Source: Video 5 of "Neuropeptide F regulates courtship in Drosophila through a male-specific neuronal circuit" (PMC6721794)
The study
The authors use genetics, anatomy, behaviour and calcium imaging in Drosophila melanogaster to study how NPF, neurons carrying its receptor (NPFR neurons) and P1 neurons, a male-specific cluster that integrates courtship cues, relate to male courtship.

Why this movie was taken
It tests for a functional link between NPFR neurons and P1 neurons. A dissected male brain (UAS-GCaMP3, LexAop-P2X2/+; R71G01-Gal4/npfr-LexA) is bathed in saline, anterior side up. NPFR neurons carry P2X2, a cation channel opened by ATP. The calcium sensor GCaMP3 (brighter when calcium rises) is in P1 neurons and a few other R71G01 neurons. The area imaged is the lateral protocerebral complex (LPC), formed by P1 processes. One panel, confocal, GCaMP3 intensity shown as a heat map (dark blue appears to be low, warmer colours higher). A baseline is recorded, then ATP is added to the bath (final 5 mM); a red "ATP" label marks it. About 10 sections, 1 µm apart, were imaged per cycle, with 2 s intervals between cycles; playback timing is not stated and many file frames are repeats. Scale bar 20 µm.

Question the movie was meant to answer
Does the GCaMP3 signal in P1 processes change after ATP is added, and if so in which direction, when and where?

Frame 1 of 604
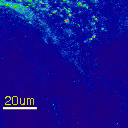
P1 neurons are a male-specific cluster that gathers courtship cues, such as the taste and sight of a potential mate, and other work shows that activating them promotes courtship. Their processes meet in the LPC, where inputs converge and outputs leave, so calcium there reflects activity in their branches rather than in their cell bodies. NPFR neurons carry the receptor for NPF, a peptide that can adjust male sexual drive. Here they also carry P2X2: when ATP arrives, the channel should admit cations and depolarise them. Flies have no P2X receptors of their own, so ATP should act mainly on these cells. Any GCaMP3 change in P1 processes would then point to excitation or inhibition passed on from NPFR neurons, directly or through intermediates.

No ATP has been marked yet, so this is the baseline. P1 processes are probably near rest: GCaMP3 is modest in the thick neurite bundle, and fades along the diffuse arborisation that continues from it. A few bright puncta may be varicosities with more calcium or more sensor; one frame cannot separate these. The resting glow matters because a fall can only be detected where there is signal to lose. R71G01 also labels a few other neurons, so not every process here need be P1.

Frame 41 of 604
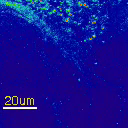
P1 processes stay at their resting calcium level, with no ATP marked yet: GCaMP3 in the neurite bundle and in the fainter arborisation beyond it only flickers, without a lasting rise or fall. P1 neurons in an isolated brain receive no scent, taste or sight of a female, so a quiet baseline is plausible, although sampling every few seconds would blur or miss brief spikes.

Most bright puncta keep their places, which argues that they are fixed structures rather than passing calcium events. They could be varicosities rich in sensor or calcium, or autofluorescent granules; only a response to ATP would help tell them apart. At the end of the interval, a few more puncta appear and the bundle looks slightly fuller, while the faint distal branches do not brighten. A small shift of the tissue or focus could explain this patchy change, so it is not yet evidence of P1 activation.

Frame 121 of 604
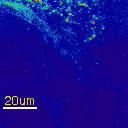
P1 processes remain at rest, with ATP still not marked, but their resting GCaMP3 signal is not perfectly steady. Beneath the flicker the neurite bundle dims gradually, by roughly a tenth over this interval, and the arborisation beyond it fades slightly. The slightly fuller bundle noted earlier lasted only a few samples, which weakens any reading of it as early activation. The thin distal branch is sometimes traceable and sometimes broken up, but its signal is so close to background that photon noise or a slight focus change could explain this.

Most of the bright puncta still hold their positions and stay bright, again more like fixed structures than calcium transients, which would be expected to rise and decay. The slow dimming of the bundle could be mild GCaMP3 bleaching, a small focus drift, or P1 calcium settling after dissection; the movie cannot separate them. It makes the reference a gently falling one: a rise after ATP would run against the trend and be easy to credit, whereas a small slow fall would mean little.

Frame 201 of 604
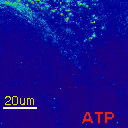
ATP has now been added to the bath, yet P1 processes show no lasting rise in calcium. When the label first appears, GCaMP3 in the neurite bundle is at the level it had just before. About two samples later the bundle dims by roughly a sixth, then recovers within a few samples and settles slightly below its level before ATP, as the slow dimming seen earlier would predict. The arborisation farther out does not share the dip, which argues against a general loss of P1 calcium; a small movement of the tissue as ATP was added could explain it as well as a brief inhibition of P1 neurons. The bright puncta hold their places, several of them somewhat dimmer.

The silence does not yet mean that NPFR neurons lack influence on P1. P2X2 opens quickly once ATP binds, but ATP must first mix and diffuse into the tissue, and NPFR neurons must then signal onward, perhaps through intermediates or slow modulators. NPFR neurons carry no sensor here, so whether they have already depolarised cannot be seen.

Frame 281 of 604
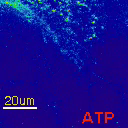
P1 processes are probably beginning to respond to ATP with a slow rise in calcium. After a weak start, GCaMP3 climbs over successive samples along the neurite bundle and into the arborisation beyond it, where patches fill in and the distal branches become easier to trace. The change is small and its size varies between samples, so it needs to persist. The fixed bright puncta keep their places without brightening together, which argues against a field-wide change in intensity and suggests that they respond little to calcium; a slight focus drift could still favour the fine branches.

A gradual, upward change suggests that depolarised NPFR neurons excite P1, directly or through intermediates, with ATP penetration probably adding delay. In other work NPFR couples to inhibitory G proteins, so opening P2X2 may do the opposite of NPF: NPF could restrain P1 by quieting an excitatory input. This movie cannot test that step.

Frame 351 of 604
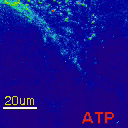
P1 processes now carry more calcium than at any earlier point in the movie, which strengthens the case that NPFR neurons excite them. The rise did not build steadily: GCaMP3 in the arborisation sagged back early in the interval, so the previous note's climb was partly flicker. The renewed rise shows first and most strongly in the short side branch, which gains about half its earlier brightness while the neurite bundle beside it gains only about a tenth. The bundle then climbs, and over the last samples the branches beyond it brighten too, with the distal tip filling in last, though that tip is faint enough that it may simply cross the detection limit later. In the final sample bundle and branches all step up together.

Several fixed puncta hold steady or dim while the processes brighten, which argues against a general gain in intensity, although a small focus shift could still add to it. Depolarised P1 neurites probably admit calcium through voltage-gated channels. The delay fits gradual ATP penetration, peptide or other modulatory signalling, or relays through intermediates; timing alone cannot choose between them.

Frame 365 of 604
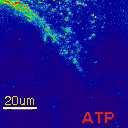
P1 processes are now clearly responding to ATP: calcium climbs faster than before and keeps rising in successive samples, beyond the earlier flicker. GCaMP3 brightens along the neurite bundle, in its short side branch and in a patch of arborisation beside it, then strengthens further at these sites and in the knot near the distal branch. Bundle and branches start up within the same sample, so the earlier hint of spread toward the tip finds no support, although a fast wave would be missed at this sampling rate.

A rise shared by most of the arbor suggests that many P1 neurites are depolarised, probably by sustained firing whose calcium accumulates faster than it is cleared, rather than by one local input. Isolated puncta still behave individually, some brightening and others steady or dimmer, and the background stays dark, so a focus or gain change is now less likely. NPFR-driven excitation fits best, but excluding other effects of ATP requires brains lacking P2X2.

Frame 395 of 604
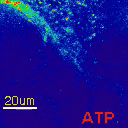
P1 processes pass their peak at different times in different parts, although ATP is still marked as present. The knot near the distal branch, the arborisation around it and the patch beside the side branch peak first and begin to lose GCaMP3 signal, the distal knot falling by about a third. The neurite bundle and the short side branch keep rising for a few samples more; the side branch then eases back somewhat, while the thickest part of the bundle stays close to its maximum, about twice its level before ATP, with its brightest spots at the top of the heat map. The response is therefore not yet switching off as a whole.

In the finer branches pumps and exchangers are probably clearing calcium faster than it enters, while entry still matches clearance in the bundle. Thin neurites may clear calcium faster because of their high surface-to-volume ratio, or input onto the arborisation may weaken first; desensitising P2X2, tiring NPFR output or adaptation in P1 could contribute, and the movie cannot separate these. Several bright puncta persist and one even brightens, so bleaching alone is unlikely.

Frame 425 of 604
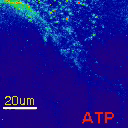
P1 processes keep losing calcium, now mainly in the neurite bundle, which had held its peak longest and falls by about a fifth here. GCaMP3 falls unevenly along the bundle and where it meets the arborisation. The short side branch holds at first and drops near the end. The arborisation farther out no longer falls: its patches change from sample to sample but hold roughly steady at about twice their resting level, with the branch toward the tip still traceable. This weakens the earlier idea that thin neurites simply clear calcium faster.

Drive onto P1 has probably weakened without stopping, so that residual entry nearly balances clearance in the finer branches while the bundle relaxes. Meanwhile the very faint fibre beyond the tip brightens gradually, to about twice its resting glow; this could be calcium rising late in a thin neurite, but a slight shift in focus could also reveal it and dim the bundle. The brightest isolated punctum stays strong, again arguing against uniform bleaching.

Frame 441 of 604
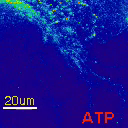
P1 processes have stopped losing calcium overall: GCaMP3 in the neurite bundle holds roughly steady, while the arborisation toward the distal branch fills in slightly by the end. The short side branch weakens a little, so the levels are not uniform. Residual drive probably now balances calcium clearance, leaving a plateau below the peak rather than a full return to rest.

The faint fibre beyond the tip is now traceable in successive samples and looks continuous, with an even fainter process diverging from it. What earlier notes called the tip is therefore probably not an ending, only the point where a thinning neurite fell below detection. Another fine fibre emerges at the far margin of the labelled region. Slow calcium entry into thin neurites could reveal them, but so could a slight change in focal depth, which is at least as likely because separate fibres sharpen while the brightest puncta dim. Some may belong to other R71G01 neurons, so this is not yet evidence of a second response.

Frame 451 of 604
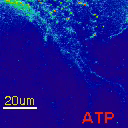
P1 processes now show a mixed pattern rather than a shared rise or fall. GCaMP3 in the neurite bundle holds near its plateau and the short side branch recovers slightly, but the arborisation between bundle and distal branch thins out by the last sample, so the slight filling-in I noted there did not last. Drive onto P1 has probably not picked up again: renewed excitation should lift bundle and arborisation together, as it did at the surge.

Meanwhile the fine fibre running on from the arborisation becomes sharper and more continuous, and the fibre at the far margin brightens in two successive steps. Calcium could be rising locally in these neurites, or in other R71G01 neurons excited on a different schedule. However, fibres sharpening while the neighbouring arborisation fades, with some puncta dimming and others appearing, fits a small drift in focal depth at least as well. That also makes the arbor's dimming weak evidence of falling calcium.

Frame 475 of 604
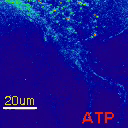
P1 processes resume losing calcium where the response had been strongest, while the finer branches hold on. GCaMP3 in the neurite bundle falls by about a quarter, ending the short plateau and bringing the bundle close to its level before ATP, and the short side branch fades too. The arborisation between the bundle and the distal branch instead recovers slightly and stays near twice its resting level, so the thinning in the previous note was mostly a brief fluctuation. Drive onto P1 has probably weakened overall, with calcium lingering in the arborisation.

The fine fibre beyond the arborisation keeps growing brighter and can be followed around its bend, now several times above its resting glow, and the process diverging from it becomes traceable as a line of faint spots. Slow calcium entry into these neurites could do this while the bundle relaxes. The far-margin fibre loses part of the brightness it had gained. Different timing in separate fibres could mean that some belong to other R71G01 neurons, but the tissue also shifts slightly in this period, so a small focus drift or tilt remains a possible cause.

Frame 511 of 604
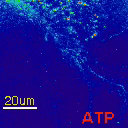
P1 processes go on relaxing, most advanced at the neurite bundle. GCaMP3 in the bundle fluctuates but ends at about its level just before ATP. The arborisation patch beside the short side branch holds at first and then dims over the later samples. Calcium clearance there probably now outpaces entry as drive from NPFR neurons wanes. The arborisation farther out loses only about a tenth and stays well above rest, so calcium outlasts the bundle's response in the finer branches. Midway through, fine parallel strands stand out within it, pointing toward the distal fibre, so this part probably contains neurites gathering into that fibre.

The distal fibre reaches its greatest brightness midway, more than a hundred imaging samples into the movie and long after the bundle peaked, and then starts to fade; the process diverging from it rises and falls with it. A rise and fall on that schedule could be a late, slow calcium transient in thin neurites, although a drift through the best focal plane would look much the same. The brightest puncta largely persist, which argues against strong uniform bleaching; mild bleaching or focus drift could still contribute to the proximal dimming.

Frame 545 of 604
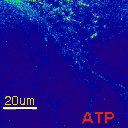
P1 processes continue to lose calcium, and the decline now falls mainly on the arborisation farther out, which had outlasted the bundle. GCaMP3 is strongest there early in the interval, while the parallel strands are distinct; they then break into scattered specks, and the arborisation has lost more than a quarter of its signal by the end. The patch beside the short side branch fades and partly recovers before dimming again, so this is an uneven relaxation rather than a switch-off. The neurite bundle, already back near its level before ATP, shows only a small further fall.

Calcium clearance probably still exceeds entry as the ATP-evoked drive from NPFR neurons wanes, although whether those neurons have quietened or P1 neurons respond less cannot be seen. The far-margin fibre, the distal fibre with its bend and the process diverging from it all fade gradually through the interval, though they remain traceable in most samples. Fading together with the arborisation fits a shared relaxation, but focus drift or bleaching could also dim thin fibres. Most bright puncta persist, again arguing against strong uniform bleaching.

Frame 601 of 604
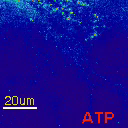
P1 processes lose the calcium signal left in their finer branches, so the ATP-evoked response looks like a delayed, transient rise rather than a lasting switch in activity. GCaMP3 fades unevenly in the short side branch and the arborisation patch beside it, while the outer strands thin to scattered specks. The distal fibre fades step by step rather than all at once and ends close to its resting glow. The neurite bundle weakens modestly and looks more diffuse, and by the end bundle, patch and arborisation are all somewhat dimmer than they were just before ATP.

Excitation from NPFR neurons has probably waned, letting pumps and exchangers bring P1 calcium down while ATP is still marked. P2X2 desensitisation, tiring NPFR output or adaptation in P1 could each do this. The final drop below the earlier resting level need not mean inhibition of P1: the bundle was already dimming slowly before ATP, and continued GCaMP3 bleaching, slow run-down or slight defocus would carry it there. Bright puncta persist, but if they are autofluorescent they say little about bleaching of GCaMP3 itself.

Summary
P1 neurons gather courtship cues, and their processes meet in the LPC. Opening P2X2 with ATP should depolarise NPFR neurons, so GCaMP3 in P1 processes reports what is passed on, directly or through intermediates. Playback timing is not stated, so times are file frames; the picture changes about every five frames.

Before ATP, P1 calcium flickered while the resting signal dimmed by nearly a fifth. ATP is marked from frame 151. A brief dip in the bundle (frames 161–165) was followed by a tentative rise around frame 281 that sagged. The short side branch brightened first (about frames 315–325), then bundle and branches surged together from frame 351. The finer branches peaked at about frames 365–371, the bundle and side branch near frame 381, at two to three times their levels before the rise. The bundle then fell, paused around frames 431–451, and was back at its level just before ATP by about frame 511. The outer arborisation stayed high longer, and thin distal fibres brightened slowly, peaking near frame 495. By frame 601 bundle and arborisation were dimmer than before ATP, which bleaching, run-down or defocus can explain.

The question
Yes: GCaMP3 in P1 processes rises after ATP. The rise is delayed and transient, and appears in the neurite bundle, short side branch and adjoining arborisation. The surge comes about 40 distinct pictures after the label; if each is one imaging cycle with its 2 s interval, that is at least 80 s. Comparing frames 145 and 281 with 365 and 381 shows it best; frame 601 shows that it does not last. The fixed puncta change little on average while the bundle doubles, so gain or focus does not explain the surge.

The movie answers direction and location clearly for this brain, but timing only in order and as that lower limit. It partly supports a functional link: excitation from NPFR neurons fits best. In other preparations, neurons did not respond to ATP when P2X2 was absent (PMC4695383, PMC5533705), but this movie has no such control and cannot show a direct connection.

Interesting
1. P1 calcium rises well after the ATP label and falls while ATP remains marked. In the paper's two companion movies, where P1 neurons carry P2X2 and NPFM neurons the sensor, the response also starts only some 20 to 35 distinct pictures after the label and then decays. Slow ATP mixing and penetration probably accounts for part of the delay, though relays, P2X2 desensitisation or adaptation may add. The transient is fairly certain, its cause is not. Imaging calcium in NPFR and P1 neurons together, then repeating with optogenetic activation, would locate the delay and the decay.

2. The response does not end everywhere at once. The bundle is back at rest while the arborisation is still raised and the distal fibres are brightest. Calcium could linger or arrive late in thin neurites, or some fibres could belong to other R71G01 neurons. My confidence in the order is moderate, in its meaning low: the fibres are faintly present from the start, and the tissue shifts by about a micrometre during the response. A calcium-insensitive second fluorophore and full stacks would test this.

3. Bright puncta do not follow the bundle's rise together. They could be autofluorescent granules or varicosities isolated from the response. I am moderately sure of the mismatch, not of their identity. Imaging brains without GCaMP3, and co-labelling a presynaptic marker, would distinguish these.

